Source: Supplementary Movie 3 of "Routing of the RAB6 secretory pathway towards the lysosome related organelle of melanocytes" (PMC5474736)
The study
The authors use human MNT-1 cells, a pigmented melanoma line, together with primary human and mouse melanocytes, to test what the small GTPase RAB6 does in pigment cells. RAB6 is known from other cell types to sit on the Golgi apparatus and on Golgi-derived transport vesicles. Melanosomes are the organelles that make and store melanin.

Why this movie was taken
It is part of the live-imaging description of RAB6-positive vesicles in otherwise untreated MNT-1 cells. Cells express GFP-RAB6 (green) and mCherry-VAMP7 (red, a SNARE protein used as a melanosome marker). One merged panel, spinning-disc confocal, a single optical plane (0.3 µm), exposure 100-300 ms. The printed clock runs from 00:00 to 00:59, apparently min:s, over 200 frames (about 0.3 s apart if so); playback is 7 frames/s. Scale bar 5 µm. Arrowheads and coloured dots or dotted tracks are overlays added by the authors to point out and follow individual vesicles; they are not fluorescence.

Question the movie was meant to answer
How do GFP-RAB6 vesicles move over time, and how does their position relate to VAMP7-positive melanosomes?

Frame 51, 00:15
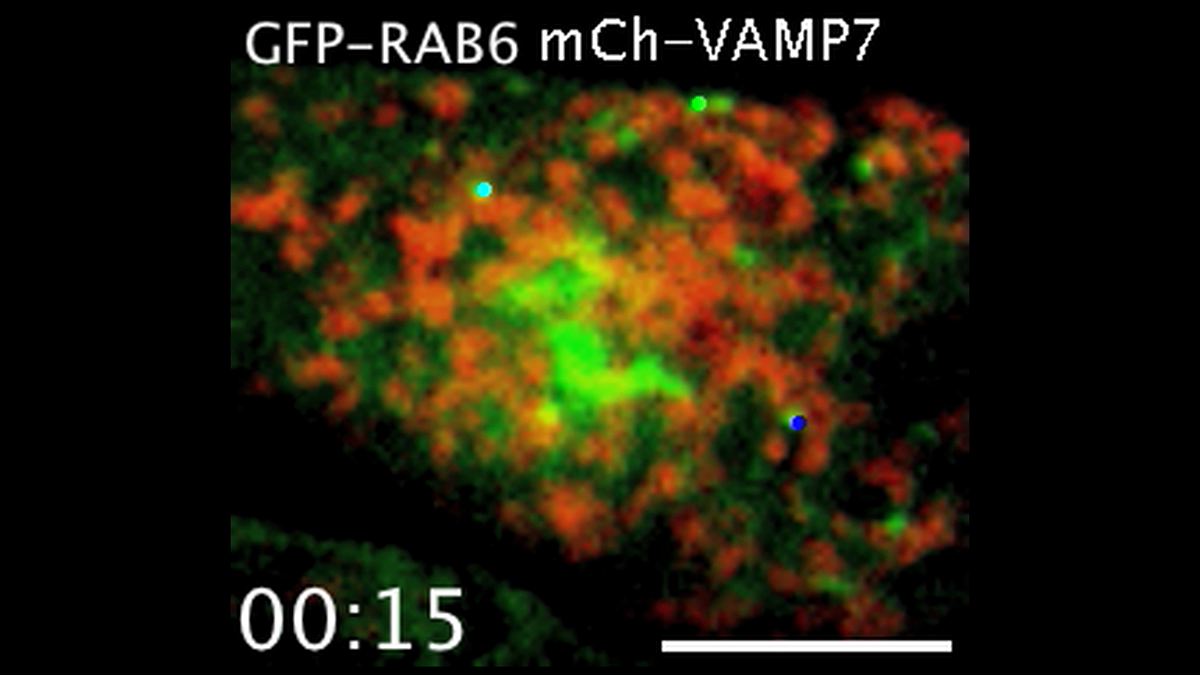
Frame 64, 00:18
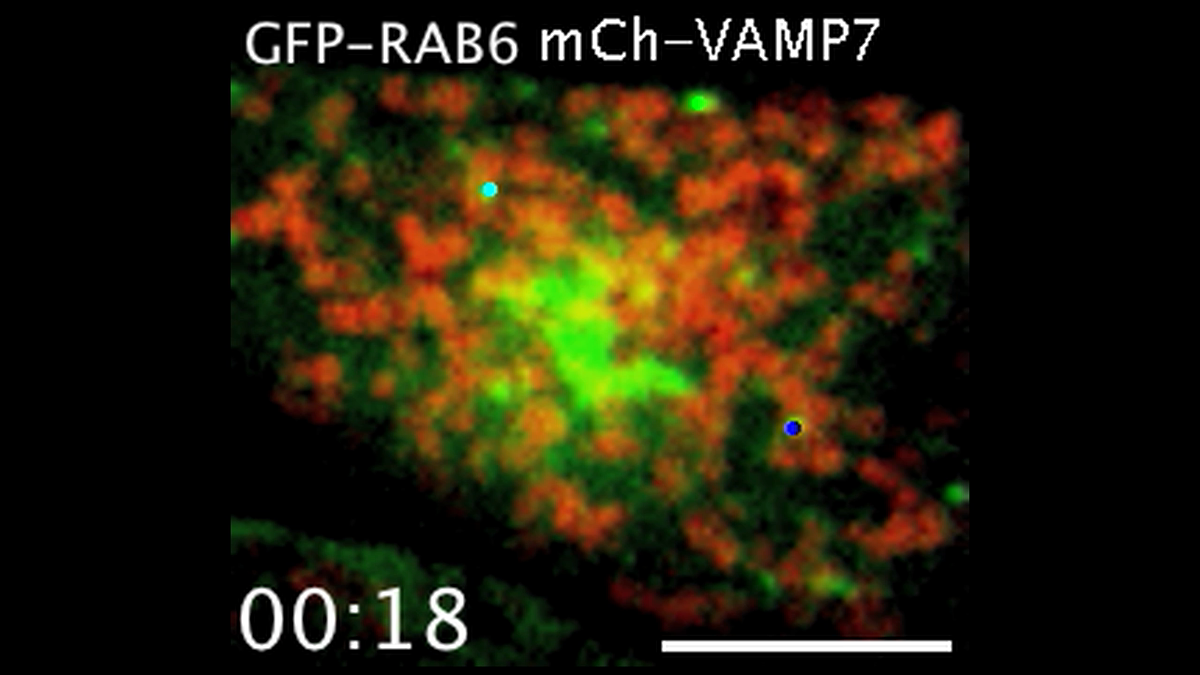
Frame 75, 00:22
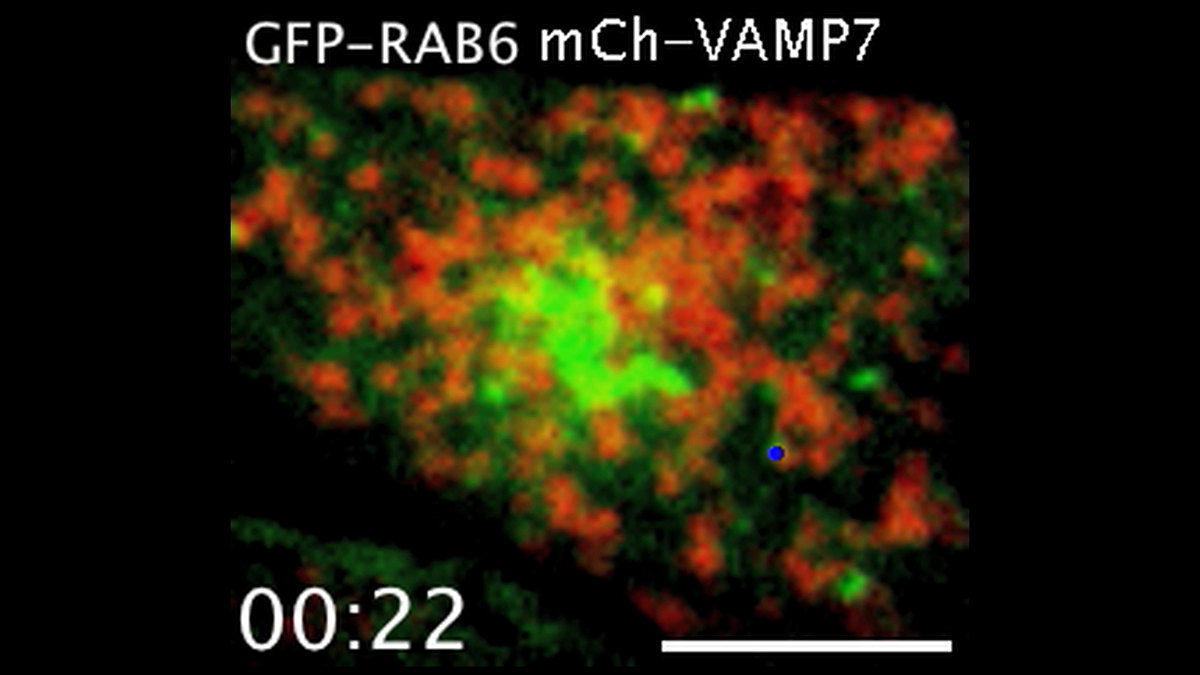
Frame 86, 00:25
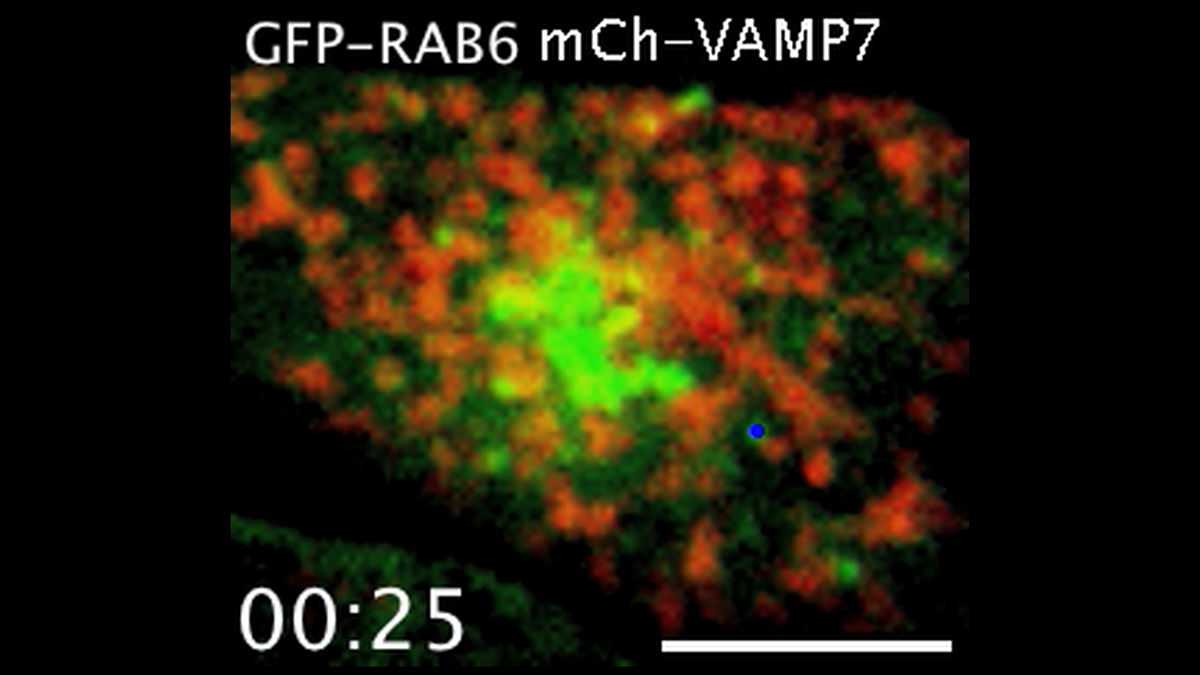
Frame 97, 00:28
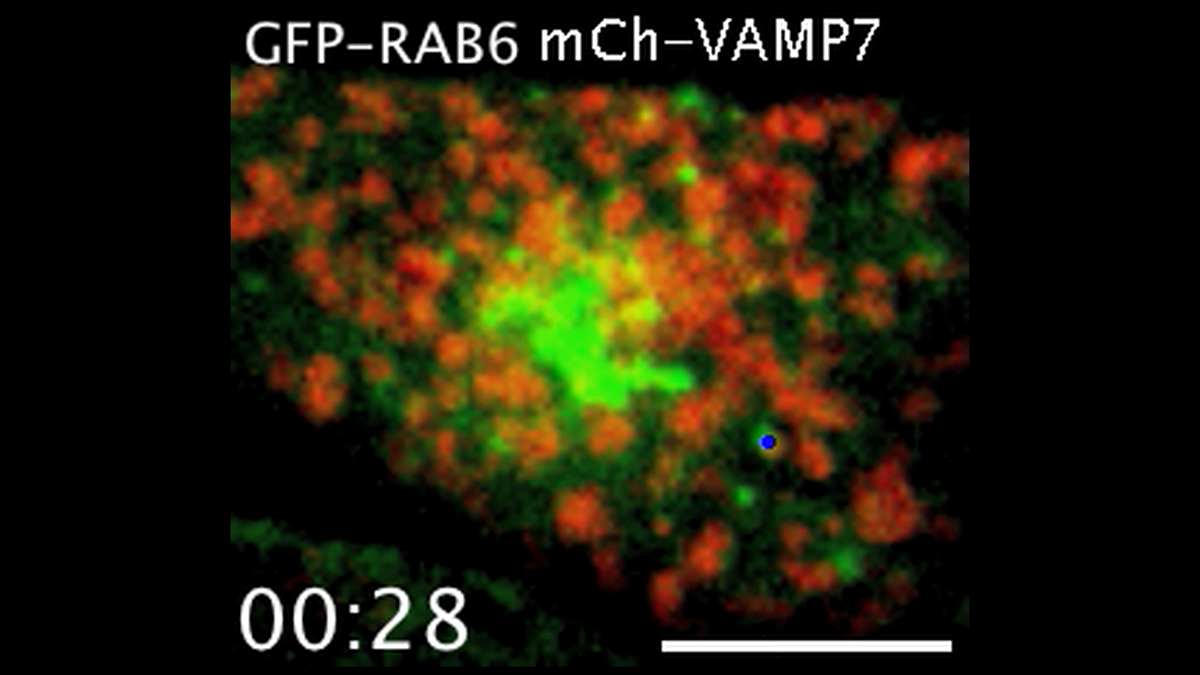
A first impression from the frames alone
RAB6 membrane stays with one isolated VAMP7 organelle for about 35 s and moves with it. My earlier notes show RAB6 signal within about 0.4 µm of this organelle's centre for most of 00:13-00:48. It sometimes overlaps the organelle, shifts nearly 1 µm with it, and leaves view beside it. Most other contacts loosen within seconds, so this one differs in kind. Inference: a stable tether may precede, delay or replace immediate fusion, so melanosomes may hold loaded carriers in reserve. Serial replacement by different carriers would look the same at this sampling.

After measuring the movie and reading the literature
RAB6 spot lingers by one pigment organelle
In one cell, one patch of RAB6-labelled membrane stays in the neighbourhood of one melanosome-marker organelle for about 37 seconds, but tracking does not show that it is attached or travels with it, and the paper already reports that RAB6 vesicles stop and stay at melanosomes.

Two of the reader's claims fail or stay unproven: the RAB6 signal is within 0.4 µm of the organelle in only 31% of frames, and it is not shown to move with it. Whether it is tethered could not be tested: one plane, no bleaching, no cargo, no fusion readout. What remains is one RAB6 spot staying near one VAMP7 organelle for about 37 s in one cell.

I matched the description to a pair by appearance and RAB6 occupancy; no coordinates were given, so this is inference. With red crosstalk subtracted, the spot is continuous over frames 43-166 and plain in the kymograph. Only 1 of 43 distinct comparison paths was as steady, and that one lies by the Golgi arm. The persistence is therefore real and unusual for this field. Signal was present before frame 43 and faded near 160-172.

The centres began 0.9 µm apart and fell below 0.4 µm only from about frame 126. The VAMP7 body moved 1.06 µm in x while the spot ended where it began: convergence, not joint travel. Step correlation was 0.19-0.38, borderline against distant tracks (p about 0.06-0.11). Synthetic spots fixed rigidly to the same organelle gave 0.52-0.71 at one offset and 0.27-0.53 at another. Rigid attachment is therefore unlikely, but loose coupling is not excluded; both channels also shared a shift near frames 65-75. At frames 114-121 the spot stretched away and then compacted, so exchange of carriers is possible.

The best explanation, at about 55%, is the one the authors give for RAB6 vesicles generally: pausing or docking at melanosomes. They report a mean pause of 5.4 s and, for Movie 5, 'long-lasting and intimate association'. Movie 5 contains one clear event lasting about 20 s to the end of the film; three other movies could not test it. A kymograph shows another vesicle stopping near a melanosome. Melanosomes carry about 1.5 RAB6 spots on average, so a close RAB6 neighbour is expected. ELKS loss reduces pausing, and ELKS captures RAB6 cargo in neurons. Against this reading, 37 s is far beyond the mean pause, and early adjacency is not contact. Chance convergence is a serious rival at about 25%.

Melanosomes holding carriers in reserve is an untested idea. The event is a long single example of behaviour the paper already describes, with attachment unproven.

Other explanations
1. Chance neighbourhood: a RAB6 structure held at its own site while a VAMP7 body drifts to it; about 25%. For: nearly all net x motion is in the VAMP7 track, separation falls 0.9 to 0.2 µm, time-shifted red gives similar proximity, correlation is below every rigid control on this body. Against: weak positive correlation and the shared shift near frames 65-75.
2. Serial replacement or exchange of carriers as the main account; about 10%. For: brightness rises at frames 75-85 and near 123; at 114-121 the spot stretches away as a strip and then compacts against the body. Against: no gap in the track.
3. A RAB6 patch on a melanosome's own membrane, not a carrier; about 3%. For: Fig. 1d-f shows RAB6 on melanosome limiting membranes. Against: early separation up to about 1 µm.
4. Stable mobile tether holding a carrier in reserve; about 5%. For: duration, and one weak rigid control (0.27-0.53) lies close to the observed values. Against: changing separation; no fusion or cargo readout.
5. Bleed-through, drift or linking artefact; about 2% for the spot. It is visible in the green channel alone and off the red body, and drift is small. Overlap after frame 126 is more exposed to residual crosstalk.

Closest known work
PMC5474736 (opened; source, nearest): same cells, markers and pausing at melanosomes. Left over as new: only a longer single example, about 37 s against a 5.4 s mean pause, with unproven contact. PMC7360120 (opened): stationary ELKS1 captures mobile RAB6 cargo at nerve terminals and, when mistargeted, at mitochondria; same capture principle, different cell and target. PMC10267580 (search abstract only): structure of ELKS/RAB6B capture; no melanosomes. PMC4582192 (search abstract only): STX13 endosomes close to melanosomes; different carriers.

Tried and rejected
Drift as the source of shared motion (at most 4 px). Bleed-through as the source of the spot. A different lower-margin organelle as the intended one (next occupancy 10%). Loose VAMP7 tracks in a check jumped between organelles and were discarded for a tighter linker. The blue-dot track as a positive control for co-movement failed: no single VAMP7 track stays with it; synthetic rigid spots replaced it. The 5 of 108 persistence count held duplicates and is replaced by 1 of 43 distinct paths. Tests that could not be run: depth (single plane), photobleaching, cargo or fusion readout, ELKS depletion in this assay.

